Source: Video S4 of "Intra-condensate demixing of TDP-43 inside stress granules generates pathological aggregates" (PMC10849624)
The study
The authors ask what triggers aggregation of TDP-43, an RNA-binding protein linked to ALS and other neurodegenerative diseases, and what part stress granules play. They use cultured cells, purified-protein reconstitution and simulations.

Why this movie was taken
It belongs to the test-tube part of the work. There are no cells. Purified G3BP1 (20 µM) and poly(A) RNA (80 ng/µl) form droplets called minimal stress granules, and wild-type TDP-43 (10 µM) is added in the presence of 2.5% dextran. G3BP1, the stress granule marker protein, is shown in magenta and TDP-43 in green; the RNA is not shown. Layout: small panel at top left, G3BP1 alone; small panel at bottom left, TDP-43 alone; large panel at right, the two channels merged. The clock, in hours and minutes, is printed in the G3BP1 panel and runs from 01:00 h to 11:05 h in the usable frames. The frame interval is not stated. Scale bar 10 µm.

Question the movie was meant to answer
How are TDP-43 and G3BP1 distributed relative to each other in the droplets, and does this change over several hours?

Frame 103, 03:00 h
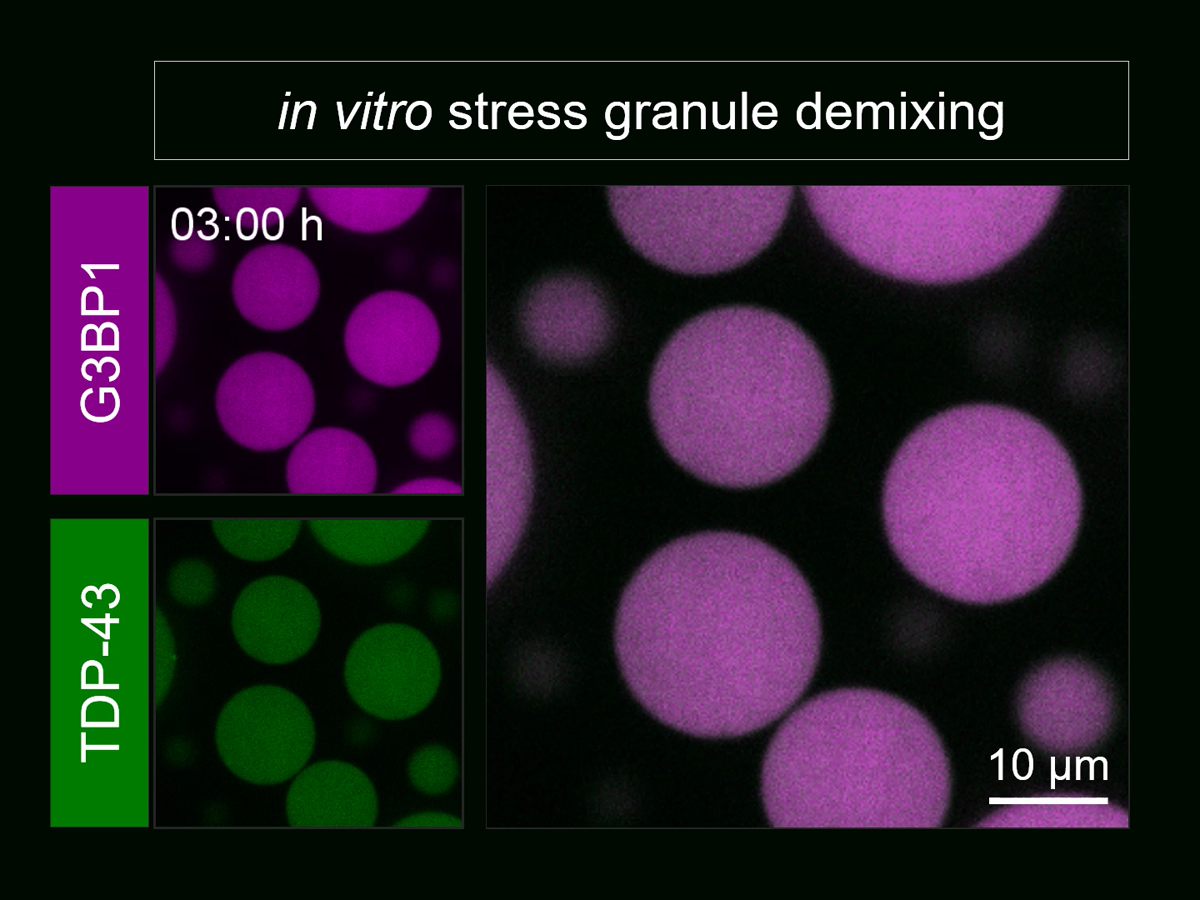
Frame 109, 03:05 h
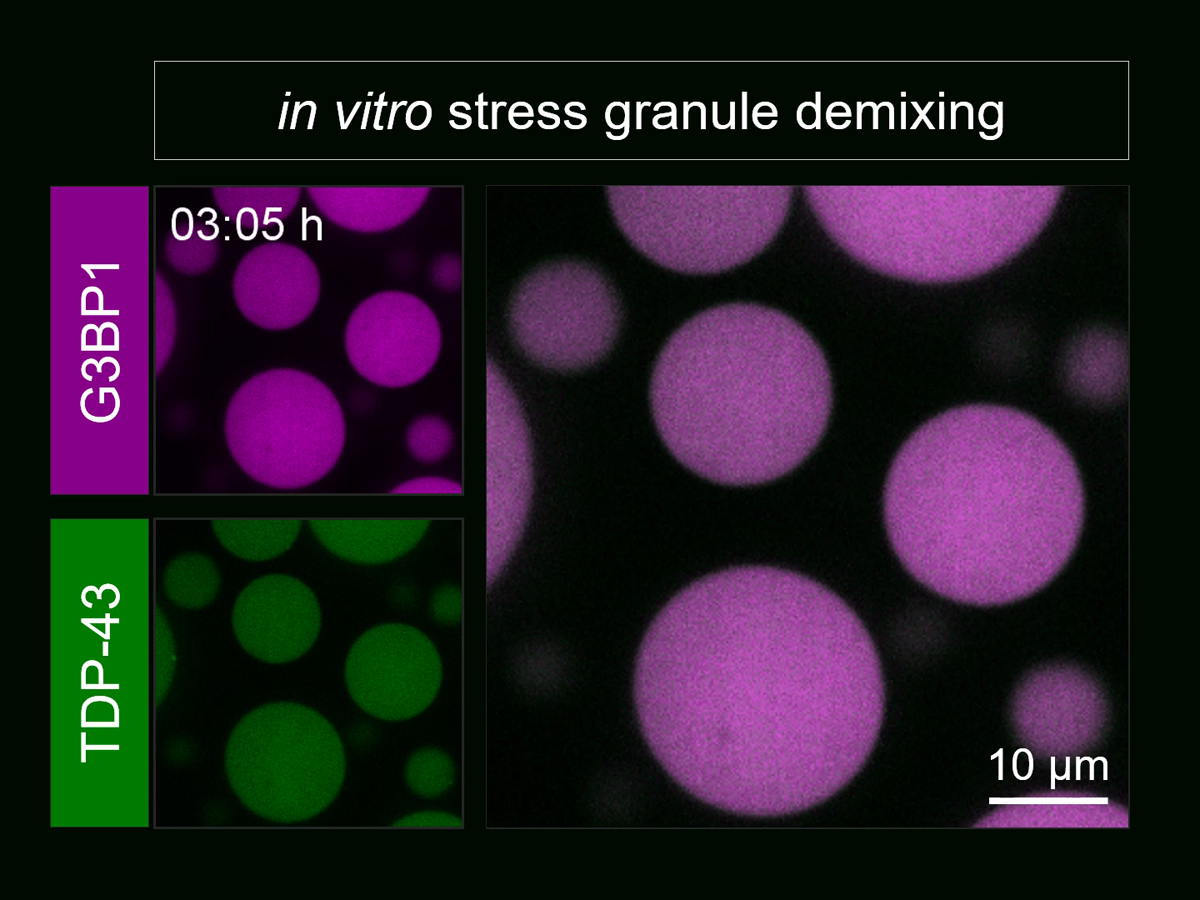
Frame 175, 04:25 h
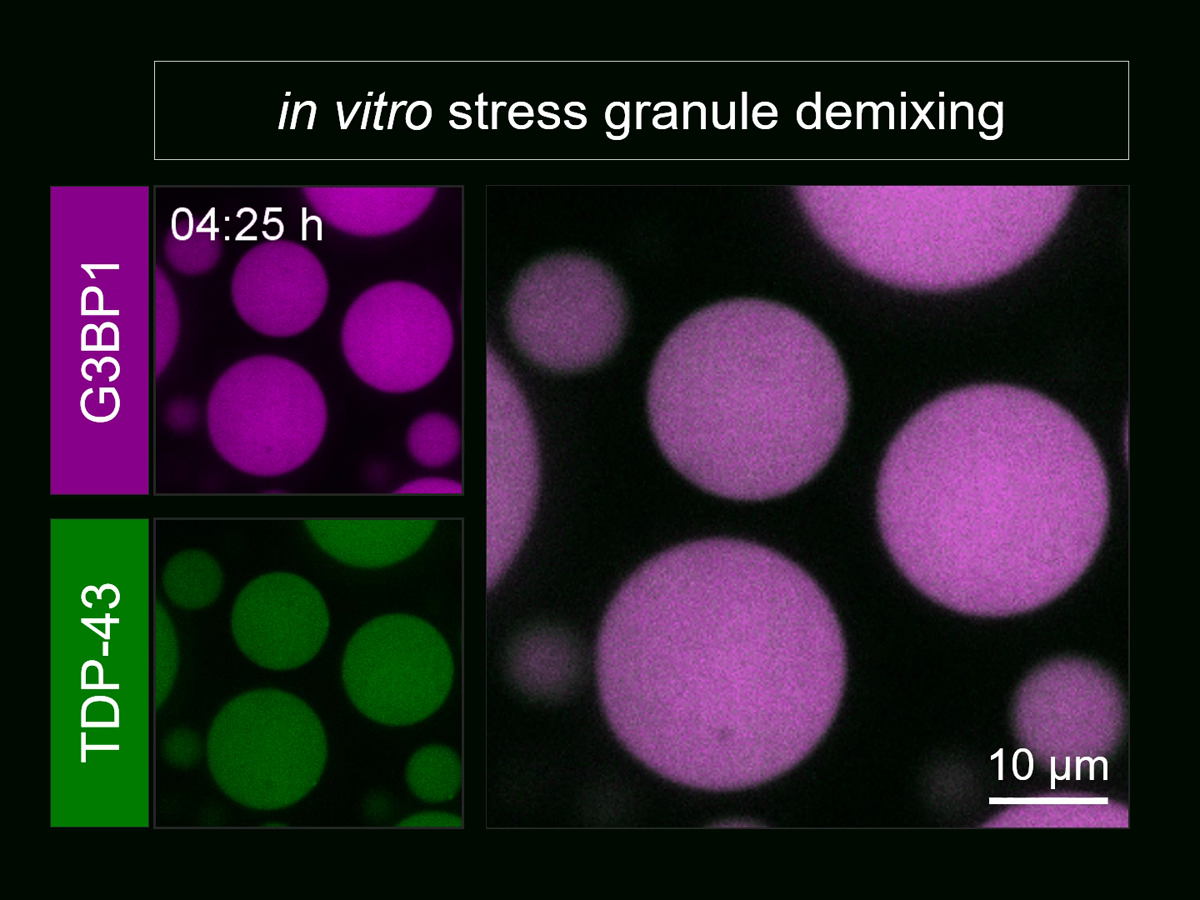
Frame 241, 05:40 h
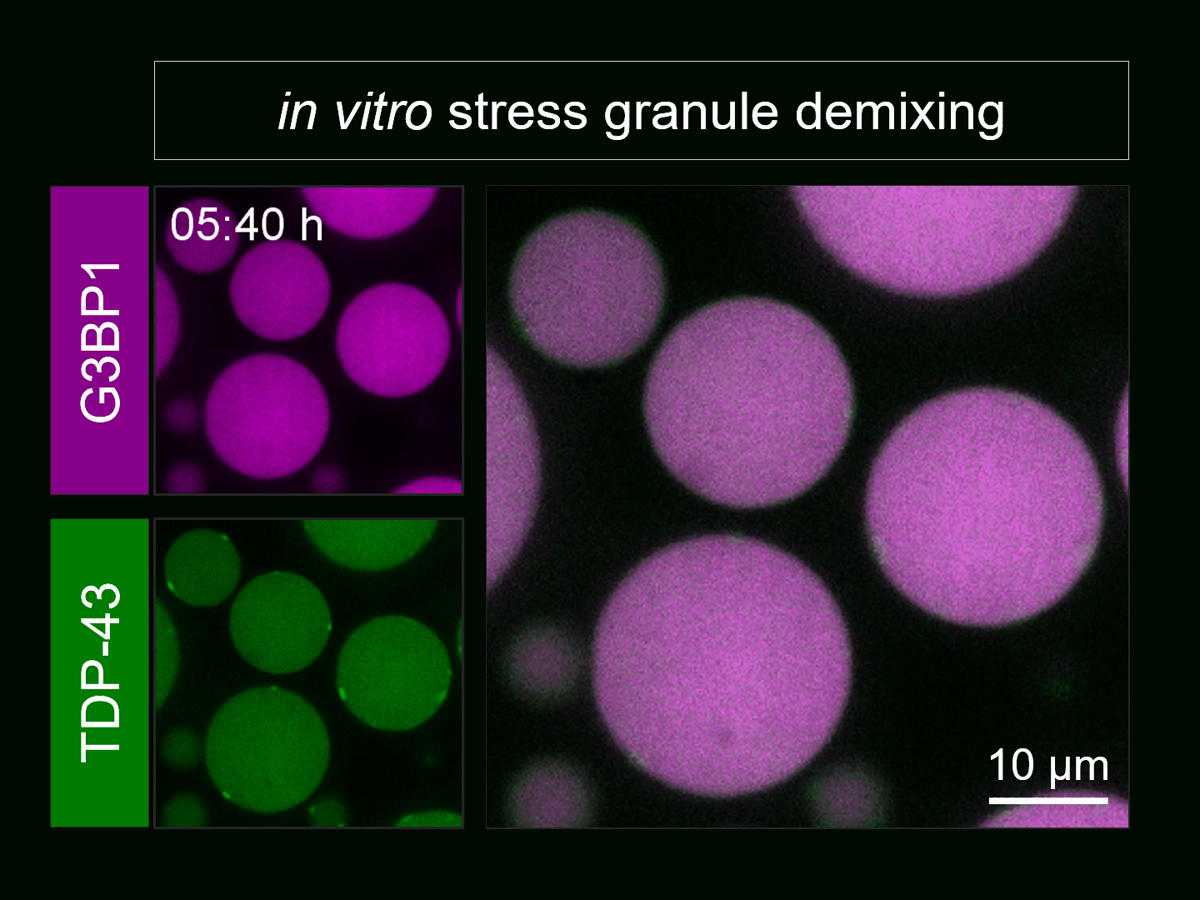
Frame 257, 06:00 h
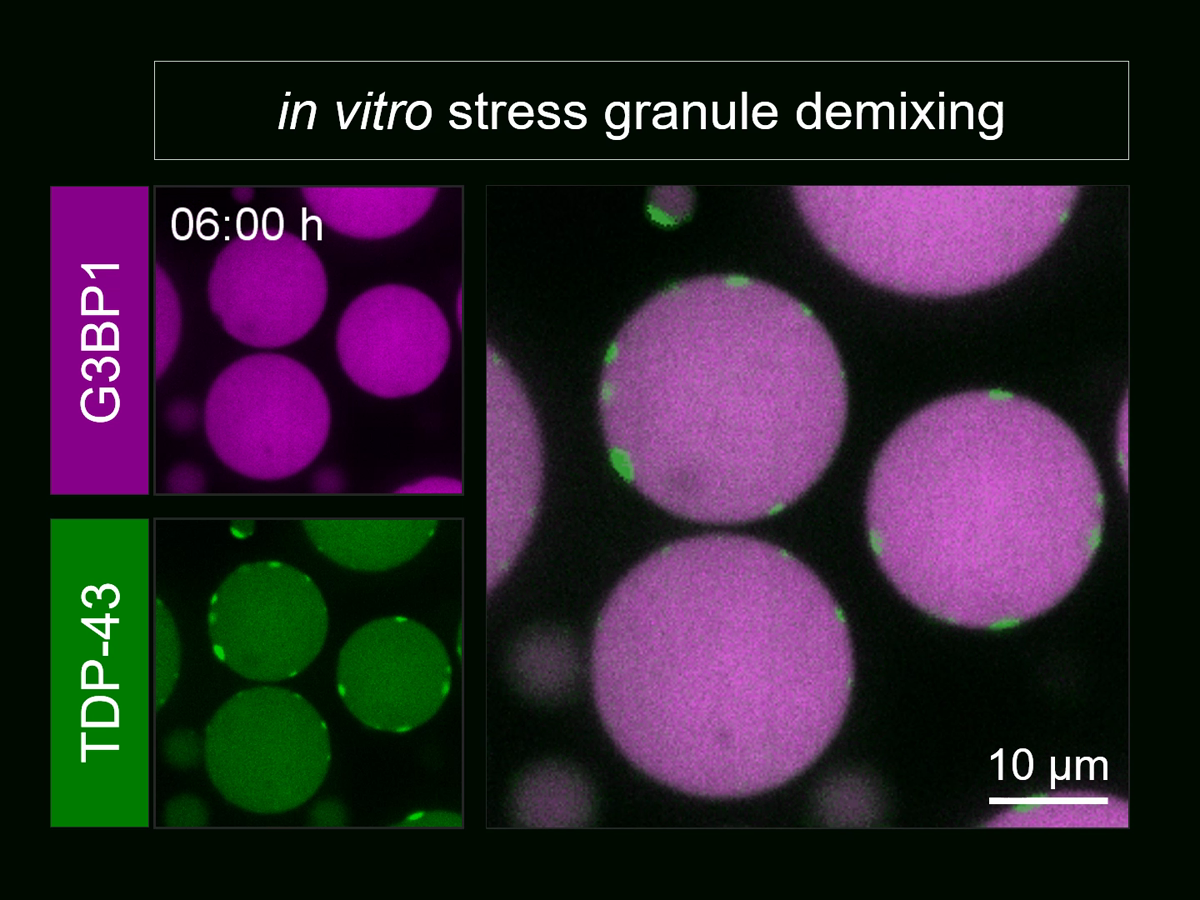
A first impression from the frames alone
An early TDP-43 speck persists for over an hour without growing, well before patches become general. Seen: one TDP-43 speck with no matching G3BP1 signal sits on a droplet margin from about 02:35 to 03:45 h and never enlarges visibly. From about 04:40 to 05:40 h patches appear on most droplets, and later ones grow to micrometres. Inference: if the mixture were already supersaturated and waiting only for a nucleus, this speck should have grown. Its failure to grow suggests that the driving force for demixing was itself rising, for example by slow oxidation of TDP-43, RNA change or loss of a solubilising factor. The delay would then be a solution-wide clock rather than a nucleation wait. The speck could instead be an inert aggregate that cannot template the liquid phase.

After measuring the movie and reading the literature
One early TDP-43 speck brightened only slightly
One tiny TDP-43 speck on one test-tube droplet was seen for about 70 minutes and brightened only slightly, hours before large TDP-43 patches formed; this is what the paper's own threshold account would predict, but many later specks could not be shown to grow either, so one speck proves little.

The tests that would settle this claim are missing: nobody added TDP-43 seeds at successive times, the early speck's material state is unknown, and it was seen in one focal plane. The one comparison I could still run did not clearly support the claim: 2 of 17 tracks beginning before 04:40 rose significantly against 6 of 26 later ones, and one of the two early risers is the speck itself. Weak signals and linking errors make this a poor test, but it is not evidence for the claim.

What is seen is one speck on one droplet. From 02:35 to 03:45 TDP-43 is concentrated in a resolution-limited spot just inside the left-edge droplet's margin, well above noise and without G3BP1 signal. 'Never grows' is too strong. Its flux rose by roughly a third to a half over the hour with borderline to modest significance, partly following the brightening droplet. It was then lost, by dissolving or by leaving focus. A later speck on the right-hand droplet doubled within 30 min, about ten times faster, but this is one well-measured contrast.

Two details of the first reading change. Fainter early specks occur on two other droplets. Patches are not general at 04:40; they spread mainly from 05:15 to 06:00.

The idea of a rising drive is sound, but it comes from the authors. They report that droplets concentrate TDP-43 until a threshold is crossed and that background oxidation drives demixing. Mixed TDP-43 climbs until about 4 h, the threshold is near 100 uM and drops to about 75 uM with an oxidant, and reductants and cysteine variants delay demixing. During the speck's hour the plotted concentration was still below the control threshold, so slow growth is expected, although that threshold may simply be the concentration at onset. Small specks at 4 h are already visible in the paper's figures.

The speck cannot choose between this and an inert particle. Amyloid-dye signal is flat until about 4-5 h, but a population average would miss one rare particle. Nor is a solution-wide clock shown: droplets start at about 04:40, 05:15 and 05:30.

No other movie repeats the reconstitution. A later paper finds that G3BP1-RNA droplets make peroxide, a plausible oxidant source. What is left as new is narrow: one early particle stayed small while in view.

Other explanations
(1) Inert or solid TDP-43 particle held near the interface that cannot template the liquid phase: about 0.30. For: resolution limited, near-constant. Against: sits just inside the margin like later patches; measurable brightening. Amytracker signal is flat until about 4-5 h (Fig S2C), which gives no support for early amyloid, but that is a population average and would miss one rare particle. Not excluded. (2) Slow real growth of the same phase, sampled imperfectly because of focus and rotation: about 0.22, raised because the full track rises 51%/h, p=0.020, and 20 of 26 later tracks also show no significant rise. Against: the right-droplet grower is about ten times faster. (3) Noise, compression or repeated frames: under 0.03. (4) Constant drive with a pure nucleation wait: excluded only if the early speck was a growth-competent liquid nucleus, which was not tested; it survives under rival 1.

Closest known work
Nearest: PMC10849624 (source, opened: checks and figures): same system, threshold, build-up, oxidation and cysteine dependence, 4 h foci. Left as new: only that one earlier particle was followed for 70 min with little brightening. PMC13738541 (opened, passages): minimal G3BP1-RNA condensates generate hydrogen peroxide and radicals, a plausible oxidant source; the passages read do not discuss early specks or seeding. PMC12918987 (opened, short text only): TDP-43 C-terminal domain clusters arrest en route to phase separation in yeast; different construct and system. PMC13336076 (search abstract only): PDI counteracts TDP-43/G3BP1 condensates.

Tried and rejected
Green-minus-scaled-red detector: picked up the clock and droplet edges because red is displayed brighter and the panels are offset by 13 px. Next detector picked up the panel border; field then restricted. Merged panel hardly shows the speck. Segmentation of touching droplets gave false margin patches; replaced by circle fits. In a check the upper-middle 05:45-05:55 values are one large patch counted several times, and the upper-left droplet could not be fitted; neither used. Population patch area mixes specks and was not used as growth. Automatic linking includes near-noise interior points and jumps between specks; reported as a weak test that failed to separate early from late, not as support. My first submission called the interpretation partly supported and gave the novel case 0.25; both were lowered after a check.

